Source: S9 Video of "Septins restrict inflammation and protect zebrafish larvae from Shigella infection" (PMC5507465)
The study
The authors inject the bacterium Shigella flexneri into the hindbrain ventricle of living zebrafish larvae, film the infection and the host's immune cells, and test what septins (cytoskeletal proteins) do in inflammation and infection control.

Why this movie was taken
It follows where and when the inflammatory gene il-1b is switched on. The larva was injected as an embryo with a morpholino that depletes Sept15, then infected at 3 days post fertilization with a low dose of S. flexneri M90T. A control-morpholino larva was filmed in parallel as a separate movie. Green: bacteria (Crimson fluorescent protein, shown as green). Red: neutrophils (lyz:dsRed). White: il-1b reporter (farnesylated, membrane-targeted GFP under the il-1b promoter). Single panel; confocal maximum projection of 2 µm serial sections, one frame about every 3 min. The printed clock runs from 0 to about 19 h 40 min; clock zero is about 20 min after infection. Scale bar 50 µm.

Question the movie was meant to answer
In a Sept15-depleted larva, when and in which cells does the il-1b reporter appear, and how do the bacteria and neutrophils change over time?

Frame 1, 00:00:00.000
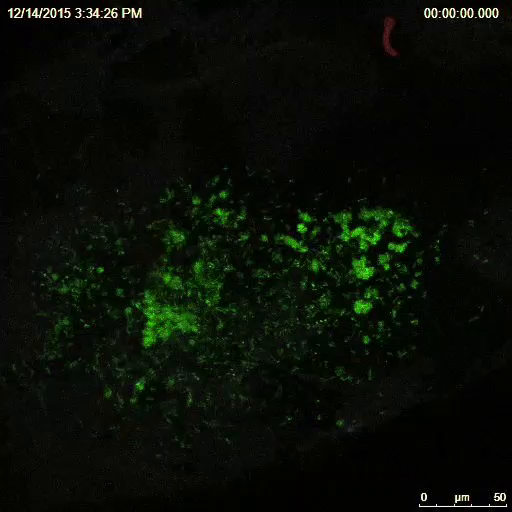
The hindbrain ventricle, a fluid-filled brain cavity that normally holds few leukocytes, has just become an infection site, about 20 minutes after *Shigella* was injected. The bacteria spread across roughly 230 µm, some as fine, scattered specks that are probably single cells or small groups in the fluid. Others form dense clumps, several about 10 µm across, which could be aggregates or bacteria already inside macrophages; macrophages carry no label here, so the frame cannot decide.

In zebrafish larvae, macrophages and neutrophils usually home to such a site, engulf bacteria and release cytokines. Sensing of bacterial products switches on il-1b, whose product amplifies inflammation and neutrophil recruitment. Septins assemble into filaments and, in other work, cage cytosolic *Shigella* and restrict it. Depleting Sept15 therefore tests whether inflammation and bacterial control stay in balance without it.

The host response has barely begun. A single lyz:dsRed neutrophil, elongated and curved as if crawling, lies well outside the bacterial mass, and none is clearly among the bacteria. No cell shows a convincing il-1b reporter outline. That fits the early time, since GFP must be transcribed, translated and matured before it glows, so the promoter could be active before the signal appears.

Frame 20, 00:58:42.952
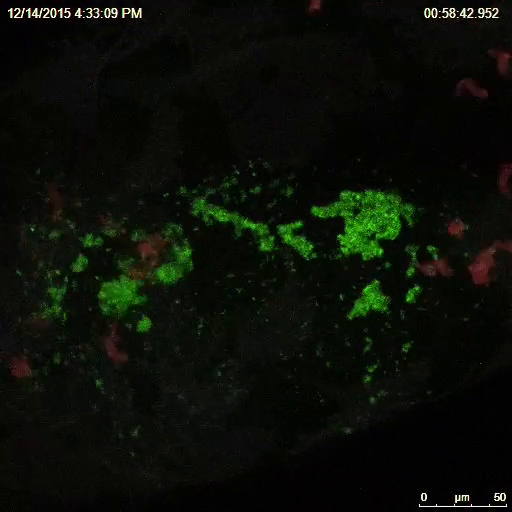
Neutrophils are now being recruited in force. Early on, one or two crawl at the edge of the region, the first reaches the left bacterial mass at about 30 minutes, and by 40–50 minutes others approach from several sides. About ten lyz:dsRed cells are now present, some pressed against bacteria. Bacterial products, chemokines and injection damage could all attract them. No il-1b reporter outline is visible yet, so this first wave precedes detectable GFP, although native il-1b may already be active.

The bacteria are consolidating. Fine specks thin out across the ventricle, while small clumps merge into strands and a compact mass about 40 µm wide, too large for one ordinary macrophage. Much of this probably reflects aggregation and settling, perhaps with growth and gathering by unlabelled macrophages. It starts before neutrophils arrive, so they did not initiate it. The left mass instead breaks into rounded clusters after neutrophil contact, consistent with phagocytes pulling it apart, but engulfment and killing remain unresolved.

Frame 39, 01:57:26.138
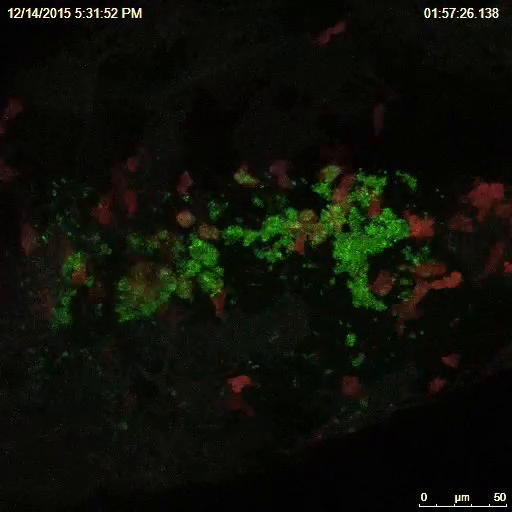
Neutrophils have moved from arriving to working through the bacteria. Their number has roughly tripled to about 30, with elongated crawlers still coming in. The right-hand aggregate stays compact until neutrophils touch its edge at about 1 h 08 min. They lie over it by 1 h 17 min, it is notched by 1 h 26 min, and it is split by 1 h 48 min. This order suggests that neutrophils pull it apart, though what remains has since joined the clump below.

Several rounded cells, about 10 µm across, now carry both lyz:dsRed and bacterial signal, so they have probably engulfed *Shigella*; overlap in depth within the projection could mimic some of this. Contact and ingestion probably also release signals that draw in more neutrophils, as in swarming elsewhere.

The left clusters regrouped around neutrophils, so their earlier break-up was not lasting dispersal. Large bacterial masses persist, showing no clear net clearance. No convincing il-1b reporter outline has appeared, even in neutrophils touching bacteria.

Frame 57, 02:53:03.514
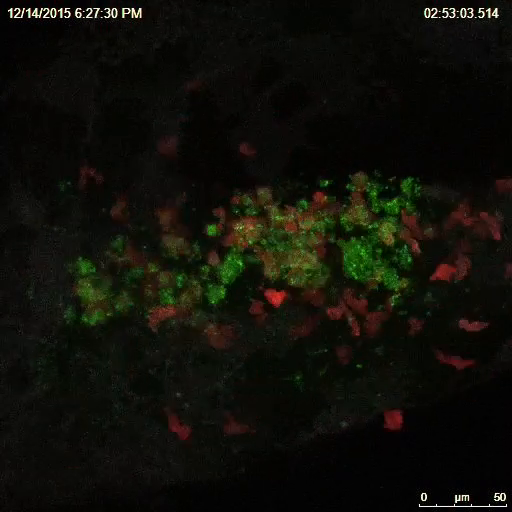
Neutrophils have gone from pulling at the bacterial masses to building clusters within them. They enter the central strand by about 2 h 07 min, and the large right-hand mass is breaking into arms by 2 h 16 min. From 2 h 25 to 2 h 34 min the centre compacts into a packed group, now about 60 µm across, in which lyz:dsRed and bacterial signal are closely mixed. Many of its members are rounded, while cells outside remain irregular or elongated. That fits crawlers stopping to engulf *Shigella*, probably reinforced by swarming signals, though stacking in depth adds to the overlap.

Loose bacterial specks have thinned, and less of the bacterial mass is free of neutrophils, but a clump about 20 µm wide persists at the right. Bacteria are therefore being gathered, probably largely into phagocytes; the weaker central signal could reflect killing or simply dispersal among cells. Sept15 depletion has not blocked neutrophil migration or clustering. Still no convincing il-1b reporter outline appears, even in this crowded cluster.

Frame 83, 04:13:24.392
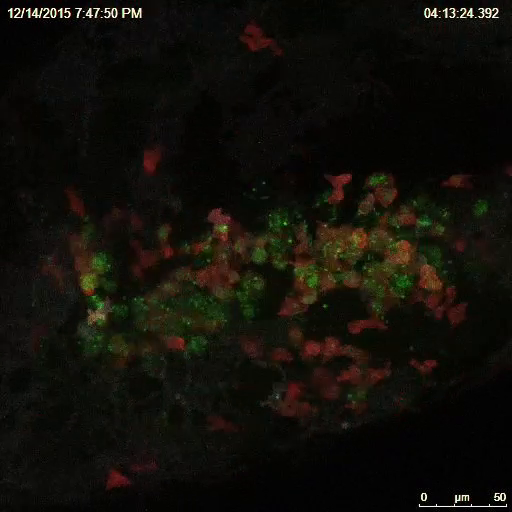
The inflammatory programme now seems to become visible: the first plausible il-1b reporter signal appears in a few cells. A crawling neutrophil looks pale, as if carrying both lyz:dsRed and GFP, at about 3 h 05 min, and others follow. By 4 h 01 min one sits against the left bacteria, and faint greyish cells with little dsRed, possibly macrophages, appear below the ventricle. The signal is weak and most bacteria-laden neutrophils lack it, so *Shigella* contact alone does not predict detectable reporter. Several of the pale cells are away from the bacteria, suggesting cytokine or damage signals, or earlier contact.

Neutrophils meanwhile dismantle the last large right-hand mass, which opens into a ring by 3 h 21 min and is mostly rounded, mixed-signal cells about 10 µm across by 3 h 46 min. Bacterial signal is now dimmer and more partitioned, fitting widespread uptake and perhaps killing, although dispersal in depth also contributes. Neutrophils still gather, including a loose group below the main infection with few visible bacteria, so recruitment continues as free bacterial mass falls.

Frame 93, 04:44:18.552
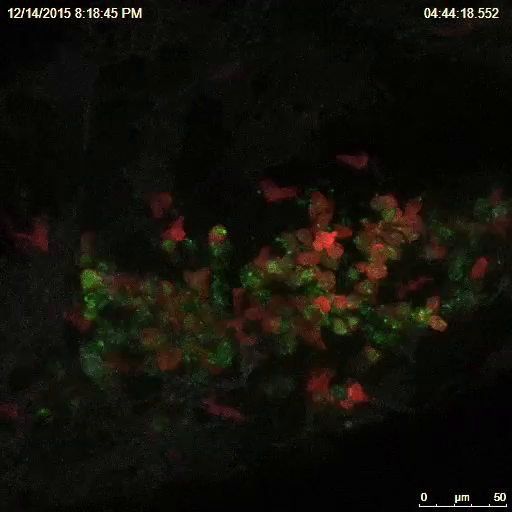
Neutrophils continue to feed the infection. The loose group below it thins by about 4 h 29 min as strongly lyz:dsRed-positive cells appear along and within the right cluster. By 4 h 44 min neutrophils also fill much of the gap between the two clusters. The brightest cells show little bacterial signal, so they are probably newcomers that have yet to ingest much, although dsRed expression and depth also vary.

The il-1b reporter remains sparse. One distinctly pale, irregular neutrophil crosses bacteria-poor space above the ventricle at 4 h 20 min but cannot be followed three minutes later, and a small pale patch appears among the right-hand neutrophils at 4 h 38 min. A more persistent hazy patch, about 15 µm across with little dsRed, sits by the lower left bacteria from about 4 h 23 min. It could be an il-1b-positive macrophage or lining cell, though its bacterial overlap leaves this uncertain.

*Shigella* signal stays punctate and mixed with rounded neutrophils, so containment continues without evident clearance.

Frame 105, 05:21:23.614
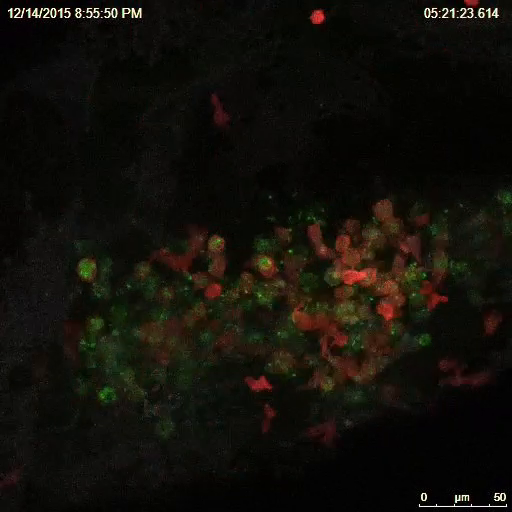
The infection is becoming uneven because the right cluster gains neutrophils and the left does not. Strongly lyz:dsRed-positive cells accumulate on the right and keep changing shape and position, while the left cluster's overall dsRed stays about the same, mostly as dim, hazy signal mixed with bacterial puncta. Neutrophils on the left may lie deeper or carry less dsRed after heavy ingestion, and no death can be followed. A rounded, bacteria-filled cell about 11 µm across stays at the left edge from about 4 h 50 min, with a similar one at the upper border of the left cluster, consistent with laden phagocytes that have stopped crawling.

The il-1b reporter now gives its more convincing outlines in cells with little dsRed. A pale, branched cell appears beside the lower right cluster at about 5 h 09 min, and thin pale outlines lie below the left bacteria by 5 h 21 min. Their shapes suggest macrophages, though these are unlabelled. Most neutrophils still lack clear reporter. Crawlers above the ventricle suggest continuing traffic, and *Shigella* persists.

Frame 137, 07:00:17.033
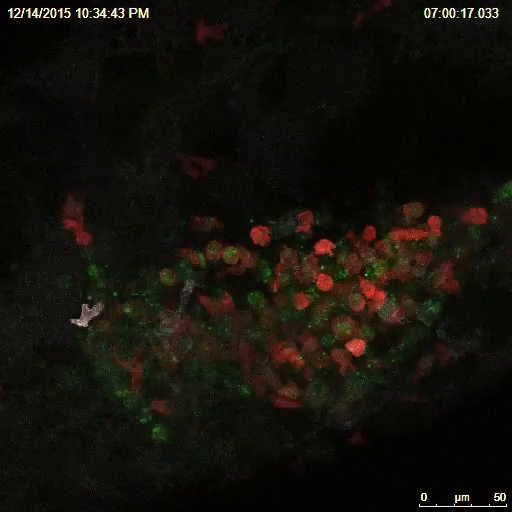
The il-1b response now becomes unmistakable, though still in only a few cells. A strongly reporter-positive, branched cell appears at the right margin at 5 h 31 min and similar ones move in and out of the right cluster until about 6 h 20 min. Another crosses from that cluster to the left edge between 6 h 39 and 6 h 48 min, about 110 µm, and is still there at 7 h; these may be one cell. Weak dsRed suggests that the brightest are neutrophils. A paler, rounded cell about 13 µm across, without clear dsRed, stays in the right cluster from about 5 h 31 min and is more macrophage-like.

Most neutrophils touching *Shigella* still lack clear reporter, so activation probably depends on cell state or history.

Strongly lyz:dsRed-positive neutrophils become rounder in the right cluster by 6 h 45 min, suggesting arrest, ingestion or early injury. At the left edge, a pale, branched, dsRed-poor cell, probably a macrophage, arrives by about 5 h 49 min and keeps returning to the bacteria-laden cell. It overlaps that cell at 6 h 26 min; the laden cell then fragments within about ten minutes, and bacterial puncta overlie the pale cell by 6 h 35 min. This fits engulfment or rupture, though neither is resolved. Bacterial signal is dimmer on the left but persists.

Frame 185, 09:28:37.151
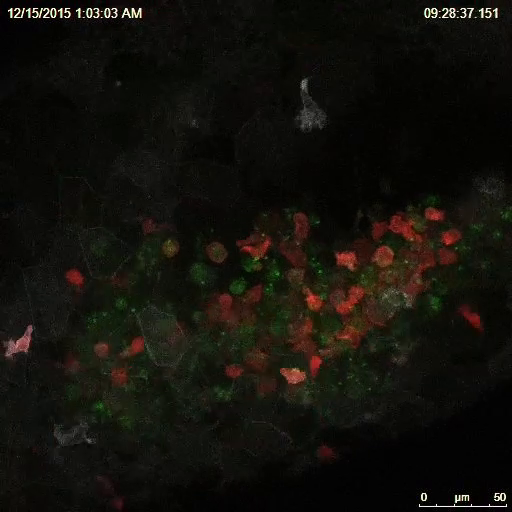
The il-1b response now spreads beyond crawling leukocytes to what is probably surface epithelium. A polygonal cell, about 25 by 35 µm, starts to show faintly over the left cluster at about 7 h 15 to 7 h 30 min and is clear by 8 h 39 min. Fainter polygons join it to the left by 9 h 28 min, their flat, fixed outlines fitting membrane GFP in skin cells. In another bacterial infection this reporter also lit keratinocytes around the inflamed site [PMC4073276]. They lack visible bacterial filling, so cytokines or damage signals may activate them, though direct sensing remains possible.

Among leukocytes, neutrophils carrying both dsRed and reporter appear more often, including one in the lower right cluster and one at the left edge at 9 h 28 min. Branched cells with little dsRed, probably macrophages, patrol the margins.

At 7 h 49 min rounded neutrophils form a single file above the infection that is gone three minutes later, probably flow along a vessel. One fast cell caught in successive optical sections could appear several times, so the file gives no count. The right cluster's lower side has lost about 40% of its dsRed since 7 h, perhaps through departure or death. *Shigella* persists in rounded, dsRed-poor clumps about 10 µm across, which may be macrophages or dying neutrophils.

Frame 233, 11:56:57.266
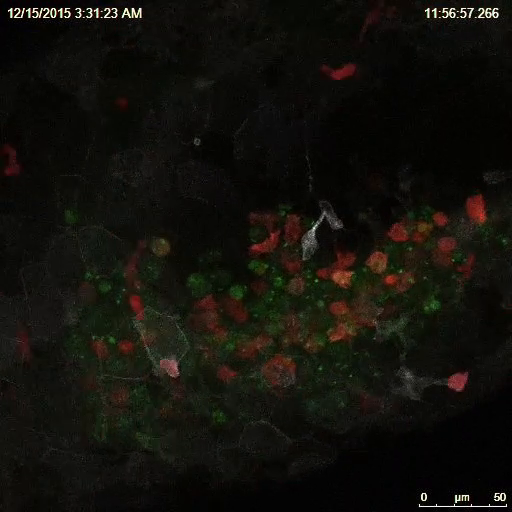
The infection now holds two kinds of leukocyte: parked, bacteria-laden cells and mobile il-1b-positive cells passing around them. Rounded cells mixing dsRed and *Shigella*, one in the right cluster and one above the left, barely move for over two hours, consistent with arrest after ingestion. The core's dsRed has dimmed, suggesting neutrophil loss or departure, but bright crawlers still arrive.

The branched reporter-positive cell above the infection crawls straight down to the right cluster's upper edge by 9 h 38 min, becomes two-lobed by 9 h 41 min and then stays. It lacks clear dsRed and trails a thin tether along its path, so a macrophage-like cell has probably been drawn in and stopped at the bacteria. Other branched, dsRed-poor cells change shape along the lower right margin; one reaches a neutrophil at 11 h 57 min, possibly making contact. Neutrophils carrying both signals come and go, one elongated across the cluster at 10 h 43 min.

The probable epithelial outlines persist, so their activation is sustained. *Shigella* clumps also persist, with total bacterial signal nearly unchanged over the interval, so no clearance is evident.

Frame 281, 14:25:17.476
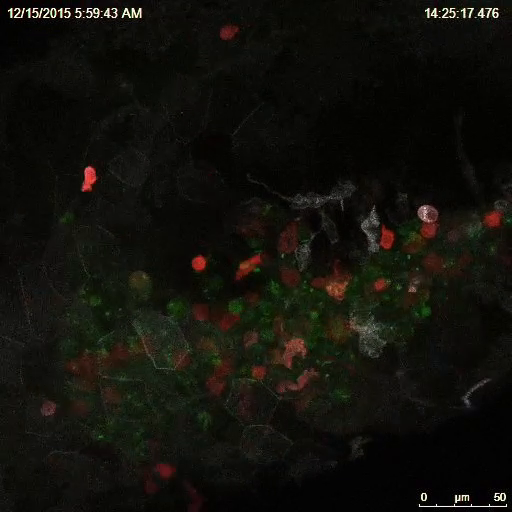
The infection is shifting from neutrophil-dominated toward a mix with more il-1b-positive, dsRed-poor cells, probably macrophages. Branched ones cross the tissue above at 13 h 11 min. A broad one, about 20 µm across, crawls in from the lower margin and has settled in the lower right cluster by about 13 h 10 min, while a long-tailed cell settles above the two-lobed one at 13 h 27 min and another joins them by 14 h. They may be taking up *Shigella* or dying neutrophils, but no engulfment is resolved.

Rounded neutrophils again appear in single file at 12 h 06, 12 h 46 and 13 h 27 min. The 12 h 06 and 13 h 27 min files are gone within about three minutes, which favours flow through a vessel; a moving cell sampled in successive sections could be drawn repeatedly, so the file is not a count of arrivals. The right cluster holds fewer distinct dsRed cells, so loss or departure now probably exceeds arrival. A strongly double-positive neutrophil reaches its upper edge at about 12 h 25 min, rounds up within ten minutes and stays, so its arrest is visible here; two elongated double-positive cells lie lower down by 14 h 25 min.

Another polygon is now outlined beside the lower one, so the probable epithelial response is widening locally. *Shigella* puncta and rounded clumps persist, without evident clearance.

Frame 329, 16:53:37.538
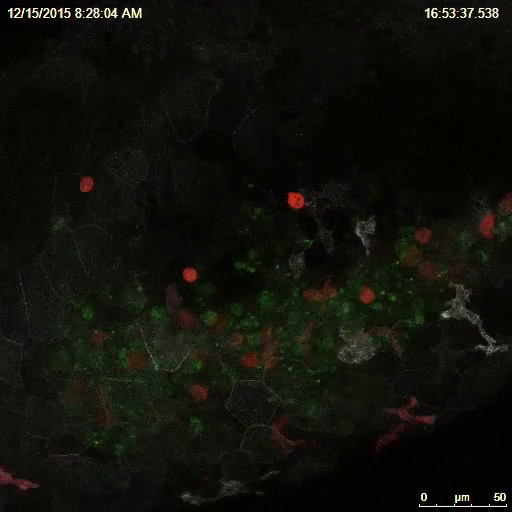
Neutrophil turnover in the infection now looks more like net loss, while il-1b-positive, probable macrophages remain. Around 14 h 50 min, several double-positive neutrophils crawl through the right cluster, but by 16 h 04 min they are gone from the core, so the reporter-positive neutrophils there are transient. By 16 h 53 min, most crawling dsRed-positive cells lie along the lower margin, either arriving or leaving.

A parked neutrophil mixed with *Shigella* has rounded up by about 15 h 10 min, is still bright at 16 h 10 min and is a dim remnant in the same place at 16 h 16 min. Such abrupt loss without movement makes death likelier than departure. The laden cell above the left cluster loses most of its dsRed soon after.

A strongly reporter-positive, branched cell with little dsRed crawls in from the right margin at about 15 h 33 min, spreads across *Shigella* from 15 h 46 min and touches the broad reporter-positive cell until 15 h 58 min, then probably stays beside a bacterial clump to about 16 h 16 min. The broad cell becomes compact and bubbly by 16 h 53 min, as a debris-filled macrophage might. The long-tailed cell above has faded, perhaps by moving or losing GFP. Probable epithelial outlines and *Shigella* clumps persist, so inflammation continues without evident bacterial clearance.

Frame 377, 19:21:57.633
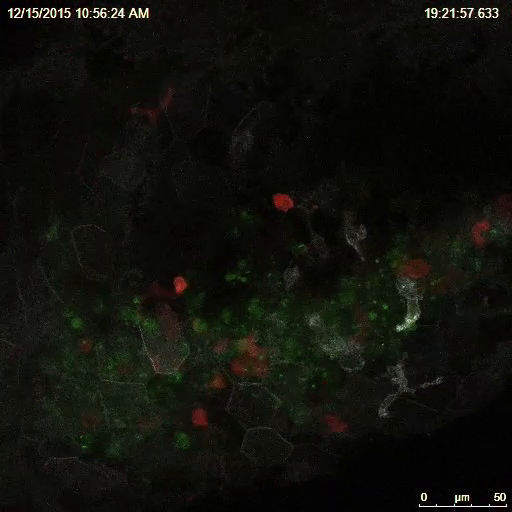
The il-1b-positive, probable macrophages are now working at the bacteria, while the neutrophils in the core keep dwindling. At the right margin, a strongly reporter-positive, branched cell reaches an arm to *Shigella* at 17 h 18 min. Similar cells, not certainly the same one, return at 18 h 07 min and lie among the bacteria by 18 h 57 min, with bacterial signal overlapping their bodies. This makes uptake likelier than before, though depth overlap remains possible.

A rounded neutrophil in the right core fades between 17 h 18 and 17 h 43 min. Higher up, two adjacent ones become a single broad, hazy one by 18 h 57 min, which a reporter-positive cell abuts by 19 h 22 min. Neutrophil death followed by macrophage cleanup would fit, but engulfment is not resolved.

Recruitment has not stopped: crawlers still use the lower margin, and two bright neutrophils stay parked above. Epithelial-like outlines and *Shigella* persist, so inflammation remains unresolved; only the control larva can show what Sept15 loss contributes.

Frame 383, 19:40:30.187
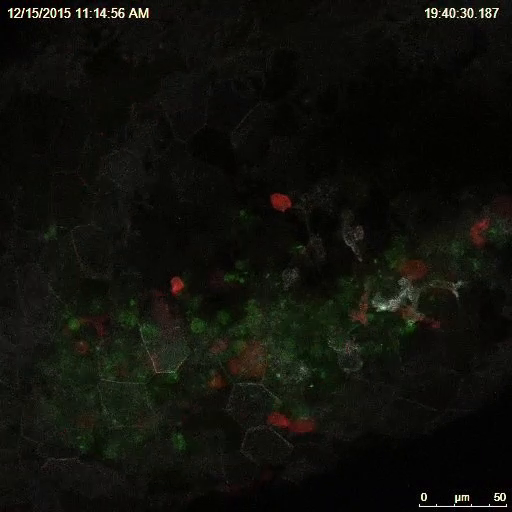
The il-1b-positive, probable macrophages are still converging on *Shigella* as the movie ends. The branched cell at the lower right margin crawls up the tissue edge, changing shape in every frame. By 19 h 40 min it meets the brighter reporter-positive cell already among the bacteria. DsRed appears within or against that brighter cell at 19 h 37 min, so it may be touching or ingesting a neutrophil, though depth overlap is possible. A weakly double-positive neutrophil, probably the same one throughout, travels from the lower margin through the cluster to this meeting point, about 85 µm in 15 minutes. At least one neutrophil thus remains fully motile.

Bright, rounded neutrophils appear in files at upper left at 19 h 28 min and again at 19 h 37 min, replaced within minutes, favouring a vessel over a tissue boundary; repeated sampling of one moving cell could inflate their number.

*Shigella*, parked neutrophils and epithelial-like outlines persist. Detectable reporter thus began in few leukocytes near 3 h, spread to probable epithelium by about 7 h 30 min, and outlasted the main neutrophil wave. Bacterial signal has stayed nearly level since about 9 h, without evident clearance.

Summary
After *Shigella* enters the hindbrain ventricle, leukocytes are recruited, engulf bacteria and use il-1b to amplify inflammation. Septins can cage cytosolic *Shigella* in other work; this larva lacks most Sept15. Bacteria began as scattered specks and clumps, which partly consolidated before neutrophils reached them. Neutrophils arrived from about 30 minutes, numbered about 30 by 2 h, and had broken the large masses into mixed clusters by about 4 h. Many became rounded with bacterial signal, suggesting uptake. They crowded the infection at about 5–9 h, then dwindled through departure, death or both, total dsRed falling to about a quarter of its level at 7 h by 17 h, although neutrophils still crawled in at the end.

Weak il-1b reporter appeared in a few leukocytes from about 3 h and became unmistakable by 5 h 31 min. Polygonal, probably epithelial cells followed from about 7 h 30 min. Branched, dsRed-poor cells, probably macrophages, were prominent after about 13 h and lay among bacteria late on. *Shigella* signal became dimmer and more dispersed, fell by about half by 9 h 30 min, then stayed nearly level to 19 h 40 min.

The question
The movie answers partly. It shows timing well: no convincing reporter at 2 h 53 min, strong branched cells from 5 h 31 min, then branched cells, double-positive neutrophils and polygonal outlines at 14 h 25 min. GFP maturation means promoter activation came earlier. Cell identity is firm only for neutrophils carrying dsRed; macrophages and epithelium are inferred from shape, although this reporter line labels macrophages, neutrophils and keratinocytes in another infection [PMC4073276]. Neutrophils rise from one at time zero to a crowd at 7 h and are sparse by 19 h 40 min. Bacteria change from bright clumps to dim, dispersed signal, but fluorescence cannot give live numbers.

In the control larva filmed in parallel, strong reporter also appears by about 4 h, but bacterial signal falls by about 80%, against about half here, and many neutrophils still fill the infection at the end. This suggests that Sept15 loss weakens bacterial control and neutrophil persistence rather than blocking recruitment. It is one larva each, with different starting bacterial signal and dsRed brightness, so it is not proof.

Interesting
1. Most bacteria-laden neutrophils lack detectable reporter, while some positive cells are away from bacteria. Contact may not suffice for il-1b activation; maturation state or cytokines may matter. The mismatch is fairly sure, its cause is not. Test: track single cells' bacterial load against reporter, with il-1b in situ hybridization to bypass GFP delay.

2. Probable skin cells switch on the reporter in a patchy, lasting pattern without visible bacterial filling. They may relay inflammation outward or respond to injection damage. The outlines are clear; their identity is probable; their persistence may reflect stable GFP. Test: an epithelial marker, destabilized GFP, mock injection and il-1 receptor depletion.

3. Rounded, parked neutrophils mixed with *Shigella* lose dsRed, one within about six minutes without moving, as reporter-positive, branched cells work nearby. A review reports more caspase-1 activity and cell death in Sept15-depleted larvae [PMC5894947]. Death followed by macrophage cleanup might transfer bacteria to macrophages; I am unsure, because departure, depth and bleaching remain possible. Test: image labelled macrophages with a cell-death dye in single optical planes, then block cell death and count viable bacteria.

